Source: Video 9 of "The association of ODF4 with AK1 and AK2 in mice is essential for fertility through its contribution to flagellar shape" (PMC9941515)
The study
The authors delete the Odf4 gene in mice and compare the shape, movement and energy supply of the sperm flagellum with those of Odf4+/+ controls. ODF4 is a protein of the outer dense fibers, which surround the microtubule axoneme in the flagellum.

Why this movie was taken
It is the Odf4+/+ control of a demembranation assay. Sperm swam in TYH medium for 90 min, then were treated with 0.1% Triton X-100, a detergent that disrupts the plasma and mitochondrial membranes but leaves the axoneme and cytoskeletal supports intact. About 120 min after the start of incubation they were moved to a solution containing 3 mM ATP, and filmed. Other movies show the earlier steps and the Odf4-/- sperm. This is a single greyscale light-microscope view with no fluorescent marker. The label marks the genotype. No clock or scale bar is visible in the frames supplied; the frame interval of this file is not stated.

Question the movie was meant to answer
What do the flagella of demembranated control sperm do when ATP is supplied from outside, in shape and in movement?

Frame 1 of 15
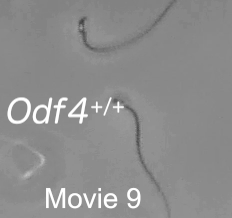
These are demembranated mouse sperm, in which the flagellum is reduced to its motor and scaffold. At the core of each tail is the axoneme, whose dyneins use ATP to slide neighbouring microtubule doublets; anchoring at the base and links between doublets turn that sliding into bends that normally travel toward the tip. Outer dense fibers flank the doublets and stiffen the tail, surrounded by the mitochondrial sheath in the midpiece and the fibrous sheath beyond it. In intact sperm, mitochondria and glycolysis provide the ATP. Here Triton has disrupted the plasma and mitochondrial membranes, so the 3 mM ATP in the bath should reach the dyneins directly. The test is whether this control machinery can bend and beat when fuel supply is no longer the limit.

Two sperm lie near focus and a third is too defocused to judge. The upper flagellum makes one deep bend just behind the head and then sweeps out in an open arc, while the lower one carries a shallow S of opposing curves. Neither is folded back in a hairpin, and both tails remain continuous as far as they can be followed, so the scaffold has survived extraction. These curves could be active bends or resting shape; one frame cannot show which, or whether ATP has restarted beating.

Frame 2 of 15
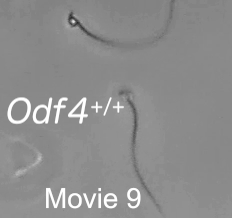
The dyneins appear to be working on ATP from the bath, because both flagella have changed shape and not just position. In the upper sperm, the sharp bend just behind the head has opened out. The midpiece now runs in a shallow curve, and the strongest curvature, turned the same way, lies much farther along the tail. This is what a bend travelling toward the tip would produce, as doublet sliding switches on successively along the axoneme. With the frame interval unknown, it could also be a later bend, so its path is not yet proven.

The lower flagellum keeps its shallow S, but the curve behind its head has relaxed and the head has swung round, probably in reaction to the tail's bending. The defocused sperm shifts too, so some drift is likely, but drift alone cannot unbend a midpiece. The curves in frame 1 were therefore not simply fixed resting shapes. The midpiece can still straighten after extraction, though a repeating beat remains to be shown.

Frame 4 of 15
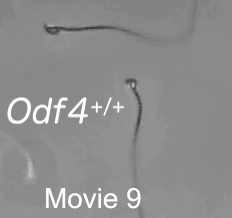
The axoneme of the upper sperm is now passing bends toward its tip, which supports the travelling-wave reading left open earlier. Its deep distal bend moves farther from the head, while the midpiece behind it first straightens and then bends gently the opposite way. That sequence fits dynein activity switching between opposing sets of doublets near the base, each bend then spreading tipward. The change is gradual from frame to frame, so this is probably one bend being followed, although an unknown frame interval leaves beat frequency unmeasurable.

The lower flagellum behaves similarly but more shallowly: its reverse curve shifts tipward and weakens, and the bend behind its head tightens again after easing. Its head and tail change focus, so some bending or rolling is out of plane. Both heads advance away from their tails in different directions, which shared drift would not produce. Thrust is likely, though a head swing within one beat could contribute. The midpiece scaffold therefore still permits bend reversal.

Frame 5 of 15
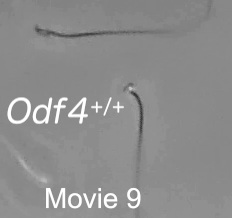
The upper axoneme keeps driving its original bend outward: that bend lies farther along the tail than at frame 4, and the reverse curve behind it has nearly flattened. The tip is out of view, so nothing yet shows the bend leaving it. Just behind the head, the midpiece shows a slight curve, under 20°, in the same sense as the original deep bend. Dynein activity may be switching back to the first set of doublets. The head, however, turns from face to nearly edge-on at the same moment while still advancing, so rolling or out-of-plane bending could produce so small a curve, and a repeating beat remains unproven.

In the lower sperm, the bend behind the head keeps about the same total angle but concentrates closer to the neck, while the reverse curve beyond it straightens. Its head swings and drops back slightly, so its earlier advance was probably at least partly a swing within the beat, not steady thrust. The defocused sperm also swings round, unlike its neighbours, so it is probably active too. Neither midpiece stays locked in one bend, as expected if the control scaffold remains flexible with ATP from outside.

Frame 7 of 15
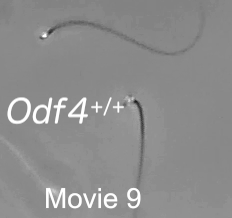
The upper axoneme now builds a strong bend at its base, opposite in sense to the original deep bend. The slight curve seen behind the head at frame 5 does not persist: at frame 6 the midpiece again curves weakly the other way, by about 15°, and this grows into an arch of about 60°. The clear event is therefore the weak reverse bend of frame 4 returning and strengthening, as expected when the opposing dynein set takes over; the frame 5 curve was either a brief partial switch or an effect of the turning head. The distal bend, which at frame 6 appears nearer the head again, deepens and then moves tipward. The flagellum thus carries two opposing bends at once, as a travelling wave requires. The head's changed appearance suggests rolling or a focus change, but a simple half-roll would have inverted the distal bend too. That distal bend is most simply the original one persisting, though rolling breaks its continuity here.

The lower midpiece does not reverse: its bend stays close to the neck while the tail beyond remains nearly straight, so its beat is probably slower or partly out of plane. All three heads shift broadly the same way, suggesting shared drift; these displacements cannot be read as thrust. External ATP probably sustains bending here, but effective swimming remains unproven.

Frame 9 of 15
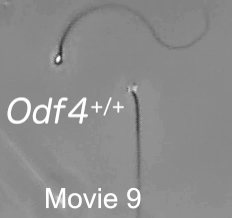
The upper axoneme is now carrying its newest bend away from the base. The reverse arch behind the head first sharpens at the neck, then broadens and deepens as its crest moves tipward along the tail, leaving the neck segment straighter. Active sliding has probably spread from the proximal doublets to those beyond. The opposing distal bend also lies farther from the head, measured along the tail, so both bends advance together: the clearest sign yet of a travelling wave. The head turns through a wide angle and is drawn back toward the tail, as expected when a deepening bend shortens the cell end to end. The arch stays smoothly rounded, consistent with a stiff but elastic scaffold.

The lower midpiece holds its neck bend briefly, then relaxes to nearly straight, with its head swinging into line. Its bend was thus not locked, though passive recoil could contribute and reversal is still unseen. The two heads move in partly opposite directions, so drift alone cannot explain this.

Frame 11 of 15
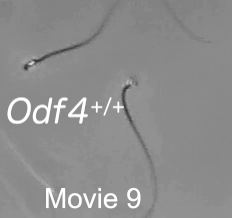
The lower axoneme now reverses its basal bend, which makes passive recoil a weaker explanation for the relaxation at frame 9: the curve behind its head straightens, then builds into a tight curve of the opposite sense, reaching about 50°. A bend of the old sense appears farther down the tail and shifts tipward as the neck bend deepens, so this flagellum also carries a wave of alternating bends. Rolling could turn an edge-on curve into a visible S, but would not by itself move its crest tipward.

In the upper sperm, the large arch passes tipward, its crest leaving the field, while the midpiece straightens and a modest opposing bend, about 40°, grows behind the arch. The old distal bend shrinks into the tail tip, now in view, so it appears to be running off the end. The head moves forward while the tip sweeps sideways by a similar distance without following it; the unfolding cell lengthens, so this need not be net swimming. With ATP outside, the upper scaffold permits repeated switching and the lower at least one clear switch, probably between opposing dynein sets.

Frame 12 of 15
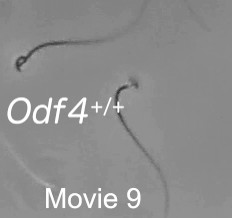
The upper axoneme has switched its basal bend back to the sense of the large arch now near its tip, so the base has gone through roughly a full cycle of alternation. A new curve rises behind the head, while the opposing bend ahead of it moves well along the tail. The slight curl left at the tip is no longer visible, consistent with the old bend running off the end, though defocus there weakens this. The head turns flat enough to show its hook, so the cell is rolling or tilting, but the distal bend keeps its sense, so a simple half-roll cannot explain the basal reversal.

In the lower sperm, the new neck bend roughly doubles, from about 50° to nearly 100°, into a true hook, so the reversed sliding is still building near the base. The hook spreads over more of the midpiece but remains centred close to the neck, while the old-sense bend beyond it keeps moving tipward. The tail between them straightens and sweeps sideways while the head hardly moves. Bath ATP is probably sustaining wave propagation, but this step produces little displacement of that head.

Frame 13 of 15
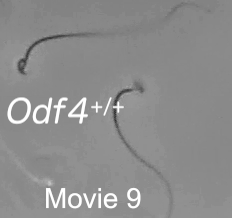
Both axonemes are carrying their current bends forward, and neither reverses its basal bend here. In the upper sperm, the new bend behind the head deepens into a clear arch, so the dynein switch inferred at frame 12 was the start of a real bend and not just a tilt. The opposing bend ahead moves farther along the tail, leaving a long, nearly straight stretch. The old large arch shrinks into a shallow curve near the tip. No reverse curl remains beyond it, which fits the earlier bend having run off the end.

In the lower sperm, the former tight hook keeps broadening and its crest moves down the midpiece, while an opposing curve farther along becomes more evident, giving a smooth S. Sliding has probably spread over a longer stretch of doublets, with the stiff scaffold distributing the curvature. Both heads shift only slightly, so bath ATP is clearly sustaining wave propagation, but net swimming still cannot be judged.

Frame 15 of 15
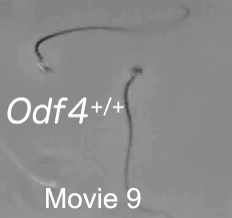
The upper axoneme is completing the passage of an old bend while its newest one strengthens at the base. The former large arch vanishes at the tip, where an upward curl, probably the opposing bend that followed it, takes its place. Behind the head the current bend tightens progressively, to about 120°, and draws the head back toward the tail, as expected if sliding in the proximal doublets is still building curvature.

The lower axoneme's broad bend first spreads farther down the tail. Then, in a single step, the midpiece largely unbends: a remnant of about 50° stays at the neck, a weak opposing curve follows, and a strong bend of about 90° appears far down the tail. This distal bend has the same sense as the broad one, so the broad bend has most simply run on tipward, while the older opposing bend it followed is no longer in view. The step is too large to follow continuously, and rolling could contribute. The head advances as the cell unfolds, so this need not be thrust.

With ATP outside, neither control midpiece stays locked, and bends form, travel and are replaced. Beat frequency, net swimming and ODF4's contribution cannot be judged from this movie alone.

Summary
The demembranated flagellum works as an exposed motor. Dyneins use ATP to slide microtubule doublets, linkages turn the sliding into bends, and the outer dense fibers and fibrous sheath stiffen the tail. Times are frame numbers because the interval is unknown; angles are as projected.

The upper sperm's deep basal bend (about 130°, frame 1) is centred farther along the tail by frame 2 and roughly halfway by frames 3–4, while the midpiece curves weakly the other way. A slight basal curve at frame 5 lasts one frame while the head turns, so it is not a secure reversal. The reverse bend then grows to about 60° at frame 7 and 150° at frame 9, when the axoneme carries two opposing bends that advance together. The base bends modestly back by frame 11 (about 40°) and switches again at frame 12. Older bends run out at the tip, and the newest basal bend tightens by frame 15. Alternation of opposing dynein sets is the likely cause; in other cilia and flagella, reverse bends are attributed to active sliding switching sides of the axoneme [PMC6249098].

The lower sperm holds and then relaxes one neck bend (frames 7–9), reverses it by frame 11, doubles it into a hook at frame 12, and spreads that bend tipward (frames 13–15). The third sperm is too defocused to analyse.

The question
Largely answered for these two cells. In shape, both control flagella remain continuous and flexible. Strong bends form at the neck, but none stays locked as a hairpin, and the midpiece straightens or reverses (upper: frames 1, 4, 9, 12; lower: frames 9, 11, with a partial straightening at 15). In movement, both show bends that form near the base and travel tipward, most clearly in the upper sperm from frames 7 to 13. The machinery for beating therefore survives extraction.

This movie contains no view before ATP. The paper's companion Movie 7, of demembranated Odf4+/+ sperm before ATP, shows them motionless, so the added ATP very probably restarts the beat, although the cells differ. With two readable cells and no timing, frequency and net swimming are unresolved. In companion movies, intact Odf4-/- sperm are folded in hairpins (Movie 6), whereas a demembranated one given ATP also passes bends without a hairpin (Movie 10). The axoneme can therefore beat without ODF4, which points to something disrupted by detergent, such as membrane or energy state, in maintaining the fold; that is an inference from few cells.

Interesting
1. The two axonemes share a bath, yet the upper reverses its base repeatedly while the lower clearly reverses once. They may differ in extraction, or in phosphorylation retained from incubation. The difference is fairly clear, but its cause is a guess. Timed recordings of many cells, with cAMP or a PKA inhibitor and a membrane-integrity dye, would test it.

2. The upper sperm's bends of one sense are very unequal: about 130° at frame 1 but only about 40° at frames 11–13, while the opposite sense reaches 150° at frame 9. Dynein switching may vary from cycle to cycle, although rolling could alter apparent depth. I am moderately sure. High-speed tracing of curvature over many beats, across ATP and calcium levels, would test it.

3. The heads alternate between face-on and edge-on views (upper: frames 4, 9, 12), suggesting that rolling or out-of-plane bending persists after extraction. Demembranated mouse sperm do roll in another study, where cAMP was required and cAMP with ADP restored near-normal rolling [PMC9502204], so rolling does not need an intact membrane. In intact sperm, a role for CatSper calcium channels is disputed: loss has been reported to impair rolling [PMC5362262], while the other paper cites evidence against it. I am unsure that these cells complete rolls, because drift or tilting could contribute. Three-dimensional imaging at controlled cAMP and calcium would test it.

